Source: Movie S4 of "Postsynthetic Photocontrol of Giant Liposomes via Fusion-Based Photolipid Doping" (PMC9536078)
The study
The authors add photoswitchable lipids to already formed giant unilamellar vesicles (GUVs) by mixing them with small vesicles made of photolipid, then use light to test whether the GUV membrane responds. These are synthetic membranes; there are no cells.

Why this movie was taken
It follows a doped GUV when the light is changed from UV-A (330–385 nm), which drives the photolipid to its cis form, to green (510–550 nm), which drives it back towards trans. The GUVs are unlabelled DOPC with 5 mol % of the anionic lipid PA. The small vesicles carry 96 mol % dazo-PC (an azobenzene switch in both lipid tails), 3 mol % cationic DOTAP and 1 mol % of the dye lipid TexasRed-DHPE. The single greyscale panel is epifluorescence (100× objective); the signal is TexasRed, brought in by the small vesicles. Both lights also excite the dye, UV-A only weakly. Printed labels state which light is on. No clock or scale bar is visible in the frames supplied, and the frame interval is not stated.

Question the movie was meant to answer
What, if anything, happens to the shape and membrane of a doped vesicle when the light is changed from UV-A to green?

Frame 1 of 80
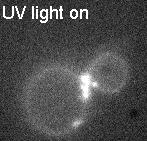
The object is a synthetic membrane under UV-A, with its photolipid driven towards cis. Its DOPC bilayer carries anionic PA, so small vesicles bearing cationic DOTAP should dock electrostatically and, if they fuse, deliver dazo-PC and TexasRed-DHPE into it. The rims of two rounded compartments, one larger than the other, are faintly but continuously labelled. This suggests that dye lipid has spread through both membranes, although a dense coat of docked, unfused vesicles could look similar. Much brighter clumps sit at the junction between the compartments and on the larger one's rim; these are probably aggregated small vesicles or folded, dye-rich membrane. The frame alone could show two adhering GUVs, but the study's preceding UV-A recording of this vesicle, which overlaps the start of this one, shows a single dumbbell-shaped vesicle constricting into these two parts. The smaller compartment is therefore a bud; its neck is not resolved. The dim rims partly reflect weak UV-A excitation of TexasRed, so they are a poor measure of how much lipid was delivered.

In other azobenzene-lipid membranes, the bent cis tails occupy more area than the straighter trans tails (PMC10625111). UV-A can therefore give a vesicle excess area, allowing buds or undulations, while return to trans should shrink the membrane against a nearly fixed enclosed volume and raise tension. Green light will test whether this budded shape can be reversed.

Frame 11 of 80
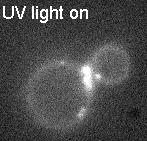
The doped membrane shows no net shape transition while UV-A stays on: both compartments keep roughly their size and stay joined. They drift together, with the bright junction clump between them, as expected for a bud still attached to its parent vesicle. The clump on the larger rim travels with the pair and changes its apparent orientation slightly, as expected for material attached to a fluid, moving membrane.

The larger compartment's outline wavers a little from frame to frame. Thermal undulations of a slack, cis-rich bilayer could cause this, but the rim is too dim and its focus too variable to establish that. A faint spot now visible on its upper rim could be a docked small vesicle or a dye-rich patch that has moved into focus.

This steadiness suggests that the membrane has settled into its budded UV-A state, and it provides the baseline for green light.

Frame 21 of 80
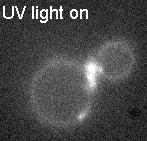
The doped membrane still shows no lasting change under UV-A, but its outline looks flexible rather than taut. The larger compartment shifts between slightly squatter and more upright contours, and now has a flattened shoulder beside the junction, while the smaller one stays nearly round. Such reversible changes would suit a slack bilayer with excess area from cis photolipid. They modestly favour the undulation reading, although tumbling or focus drift of a non-spherical vesicle remains possible.

At the junction, the small dye-rich spot that sat apart from the main clump now appears continuous with it. The aggregate or folded membrane has probably turned or been pushed together as the compartments jostle; overlap in projection would look the same, so this is not evidence of fusion. The faint spot on the upper rim is no longer distinct, which fits a particle or patch moving out of focus. The two compartments remain joined.

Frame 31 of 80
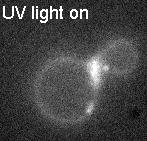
The doped membrane remains mobile but unswitched: UV-A is still on, and the two compartments stay joined with no lasting shape transition. The larger compartment's contour keeps shifting and ends rounder, while the smaller one appears slightly drawn out toward the junction by the end. This fits a slack, cis-rich bilayer bending under thermal forces, although tilting of the pair or focus drift could contribute.

At the junction, the small dye-rich spot separates from the main clump, draws close again, then stands apart once more. Its earlier merging was therefore transient, from projection or jostling; it probably sits on a flexible attachment or on the neighbouring membrane. The clump on the larger rim turns more upright and, late in the interval, lies closer to the junction. It may be sliding within the fluid bilayer or being carried by rotation of the vesicle. The faint upper-rim spot briefly returns and disappears again, favouring an attached particle or patch crossing the focal plane over a lasting change in the membrane.

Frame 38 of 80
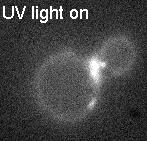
The doped membrane stays in its UV-A state, flexible but without a lasting shape transition, and the two compartments remain joined. The larger one bends from rounder to slightly taller by the end, with a sloping shoulder beside the junction. That shoulder resembles the flattening seen earlier, so the membrane is probably revisiting similar shapes because it has area to spare; tilt or focus drift could still contribute.

The clump on the larger rim stretches into a fainter streak along the membrane, then becomes compact again, which suggests a flexible fold or a loose group of small vesicles held against the bilayer. It also ends about a tenth closer to the junction clump, continuing the slight approach seen before. It may be sliding in the fluid membrane, although rotation of the vesicle would foreshorten the gap in the same way. The small junction spot closes on the main clump and again looks joined to it. Since it has separated before, this is probably reversible contact or overlap rather than fusion.

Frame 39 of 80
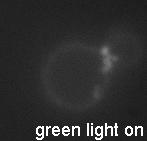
The doped membrane is now under green light, which should start driving dazo-PC back towards trans, but this first frame shows no clear shape transition. The two compartments remain distinct, and the pair is at most a few per cent shorter than under UV-A. The larger one looks somewhat rounder than its taller contour a frame earlier, which is the direction expected if area is being lost and slack taken up. However, its outline rounded by a similar amount under UV-A, so this is not yet a response.

The pair and its attached clumps have jumped together, probably through drift during the switch or an image shift from changing filters. The junction clump now resolves into several lobes, supporting an aggregate or folded membrane, and the rim clump is more upright but about as far from the junction. TexasRed should be excited better by green, so the dimmer image probably reflects illumination still coming up, or new exposure or display settings, rather than dye loss.

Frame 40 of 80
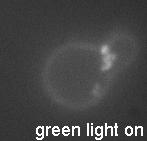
The doped membrane is starting to contract as green light returns photolipid towards trans. The smaller compartment's outer rim has come closer to the junction, and the joined pair is about 6% shorter than it was under UV-A, outside the range of its earlier wavering. The notch between the compartments on the rim-clump side is also shallower, and a faint wall bulges outward there, beyond the clumps. Loss of membrane area as dazo-PC straightens would both draw a bud in and widen its neck, so the neck is probably beginning to open. The rims are better focused than a frame ago, which could exaggerate the step, and the mouth of the neck lies behind the junction clump.

The junction clump keeps its lobes and the rim clump its place, so neither has visibly merged into the bilayer. Vesicle, clumps and background all brighten together, which points to illumination or dye excitation still rising rather than to lipid delivery.

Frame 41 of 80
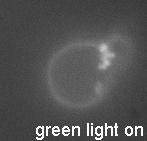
The bud is now being drawn into its parent as the doped membrane contracts, as expected if dazo-PC is straightening back to trans and taking up less area. The far rim of the larger compartment and the outer rim of the smaller one both move inward toward the junction, and the pair is now about 10% shorter than under UV-A. Drift would carry the rims the same way, so this is a real shortening. The larger outline is also nearly circular and smoother, as expected when slack is pulled out of a bilayer and tension rises.

The notch on the rim-clump side is almost bridged: a diffuse outer wall runs from the smaller compartment down to the rim clump, outside the line joining the two clumps. This suggests that the neck is widening quickly, although its mouth is not resolved. Area loss against a nearly fixed volume would do this; so would a fall in spontaneous curvature, which helps hold buds in another azobenzene system where light of a second wavelength makes them retract (PMC6096984). The rims have sharpened again, so refocusing could account for part of the shortening, but the step continues the one before.

The junction and rim clumps persist, so the smoother outline does not come from their absorption.

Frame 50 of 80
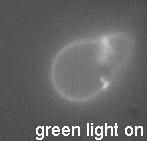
The doped vesicle merges its two compartments into one tapered body, as expected if trans dazo-PC takes up less area and tension pulls a bud open. Most of this is fast: the notches on both sides are gone by about frame 42, and by frame 43 the pair is about 14% shorter than under UV-A. Its length then barely changes, and the smaller compartment's outer rim sweeps smoothly into the larger one's, giving a pear-like contour that lasts to this frame. Nothing like it occurred during 38 frames of UV-A, where every change of outline reversed. The green signal was itself still rising steeply during the fast step, so the growing light dose may have set part of its pace.

No continuous wall is visible between the two clumps, which supports a bud whose neck has opened wide; a septum lying out of focus could look similar. The larger compartment shrinks slightly in projection while the smaller one broadens at its base, so area loss and flow through the neck are probably both reshaping the vesicle.

The junction clump blurs as the rim clump sharpens, so the vesicle is probably tilting. That blur, and the rim brightening alongside the background, do not show that the clumps' lipid is entering the bilayer.

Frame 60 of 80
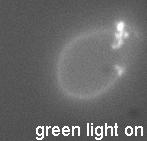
The doped vesicle, already one tapered body, keeps evening out, with its broad part growing as the remnant of the bud becomes shallower. Over these frames the far rim of the larger part moves away from both clumps, reversing its slight shrinkage up to frame 50. The lobe beyond the clumps thins, and the slight hollow beside the junction clump rounds out, leaving an egg-shaped contour. This is slower than the opening of the neck and suggests that contents and membrane are redistributing through a shared lumen. Tilt back into the plane could contribute, because the projected outline also enlarges a little, and the lobe's outer rim is now barely in focus.

The clumps stay about equally far apart while shifting toward the narrow end, so they may be carried along the fluid membrane as the former neck is remodelled. The junction clump sharpens into lobes with a bright knob, mostly by refocusing, and both clumps remain distinct from the bilayer.

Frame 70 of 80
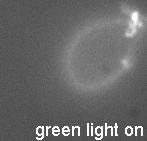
The doped vesicle has nearly finished absorbing its smaller lobe and now reads as one ovoid body, as expected if trans dazo-PC leaves too little area to keep a bud. The faint outer rim of the former lobe comes into view by about frames 67–68, running close past the rim clump up to the junction clump, with no clear lobe left beyond them. Its smooth continuity with the larger rim fits an outer wall around one shared lumen.

The clumps sit slightly farther apart and the junction clump now lies at the narrow end. With no neck left to see, this probably reflects membrane flow carrying them along the outline, although tilt could contribute. The body is still not circular, so relaxation may be incomplete.

The rim clump blurs and recovers, and a faint tail appears outside the junction clump. Both probably reflect turning or refocusing of persistent dye-rich material, which is not visibly being absorbed.

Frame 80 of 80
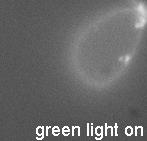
The doped vesicle now reads as one continuous body, consistent with its smaller lobe having been absorbed as dazo-PC returned to trans. Between the two clumps, where the wall was faint, a smooth outer rim becomes traceable from about frames 72–73 and sharp by 77, with only dark medium beyond it. The end carrying the junction clump is reaching the edge of view.

The single body does not relax to a sphere. It turns more upright and ends somewhat narrower and more elongated, with an aspect ratio of very roughly 1.5. The membrane probably still has excess area, or the clump holds that end; tilt could also contribute.

The clumps move a little farther apart, as membrane flow or rotation would carry them. The rim clump resolves into two lobes just inside the outline, and neither clump is visibly absorbed. Overall, green light was followed by reabsorption of the bud, but without a green-insensitive control the movie alone cannot prove that photoswitching caused it.

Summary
Cationic small vesicles dock on the anionic DOPC membrane and, if they fuse, deliver dazo-PC and TexasRed. In other azobenzene membranes, cis lipids occupy more area than trans lipids (PMC10625111), so UV-A creates slack and the return to trans removes it. Times are frame numbers, because the interval is unknown.

Under UV-A (frames 1–38), two dye-rimmed compartments stayed joined, and the larger one wavered reversibly, consistent with excess area. The study's preceding UV-A recording of this vesicle shows the smaller compartment forming as a bud. Green light appeared at frame 39. The pair shortened by about 14% and lost the notches between its compartments by about frames 42–43, giving a pear shape. More slowly, the remnant of the bud became shallower (frame 60), leaving an ovoid by frame 70 and one elongated outline by frame 80. Probably the bud's contents returned through a widening neck as membrane area fell. Bright clumps persisted throughout.

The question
After the change to green, the doped vesicle lost its two-compartment shape and became one continuous body, apparently by reabsorbing a bud. The movie answers partly. The shape change is clear: compare frames 1, 31 and 38 (two compartments) with 43 and 50 (pear-shaped) and 80 (single outline). It began within a frame or two of the switch, after 38 UV-A frames whose fluctuations reversed. A companion movie of a doped vesicle supports reversible control: it elongates at once under UV-A and rounds up within about ten frames of green. Elsewhere, photolipid-free vesicles did not change area under UV (PMC10625111). The cause is still not proven here: this is one vesicle and one switch, with no photolipid-free control under green. Tilt, focus and drift affect the outlines, and the neck was never resolved. Rim brightness cannot measure lipid delivery, since green excites TexasRed better.

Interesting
1. Dye-rich clumps survive the remodelling, one of them at the original neck. They could be unfused or hemifused small vesicles, or folded membrane, holding photolipid back from the bilayer. Their persistence is clear; their nature is uncertain. FRAP of the clumps and lipid-mixing plus content-mixing assays would distinguish these.

2. The final body is elongated rather than spherical. Excess area may remain, perhaps because green leaves some dazo-PC in cis, or the junction clump may hold that end. Confidence is moderate, as tilt could contribute. Confocal stacks would give area and volume; micropipette aspiration would give tension.

3. The merger has two phases: the notches vanish within about four frames, then the single body reshapes over some 30 more. In other azobenzene-lipid vesicles, the shape response to cis-to-trans switching takes a fraction of a second and is set by hydrodynamics and membrane viscosity (PMC10625111). Here the green signal was still rising during the fast phase, so light dose may limit it, while slow flow, rotation or clump drag may govern the second. The two phases are fairly certain; their limiting steps are guesses. Varying green intensity, with timed frames and a lumen dye, would separate them.

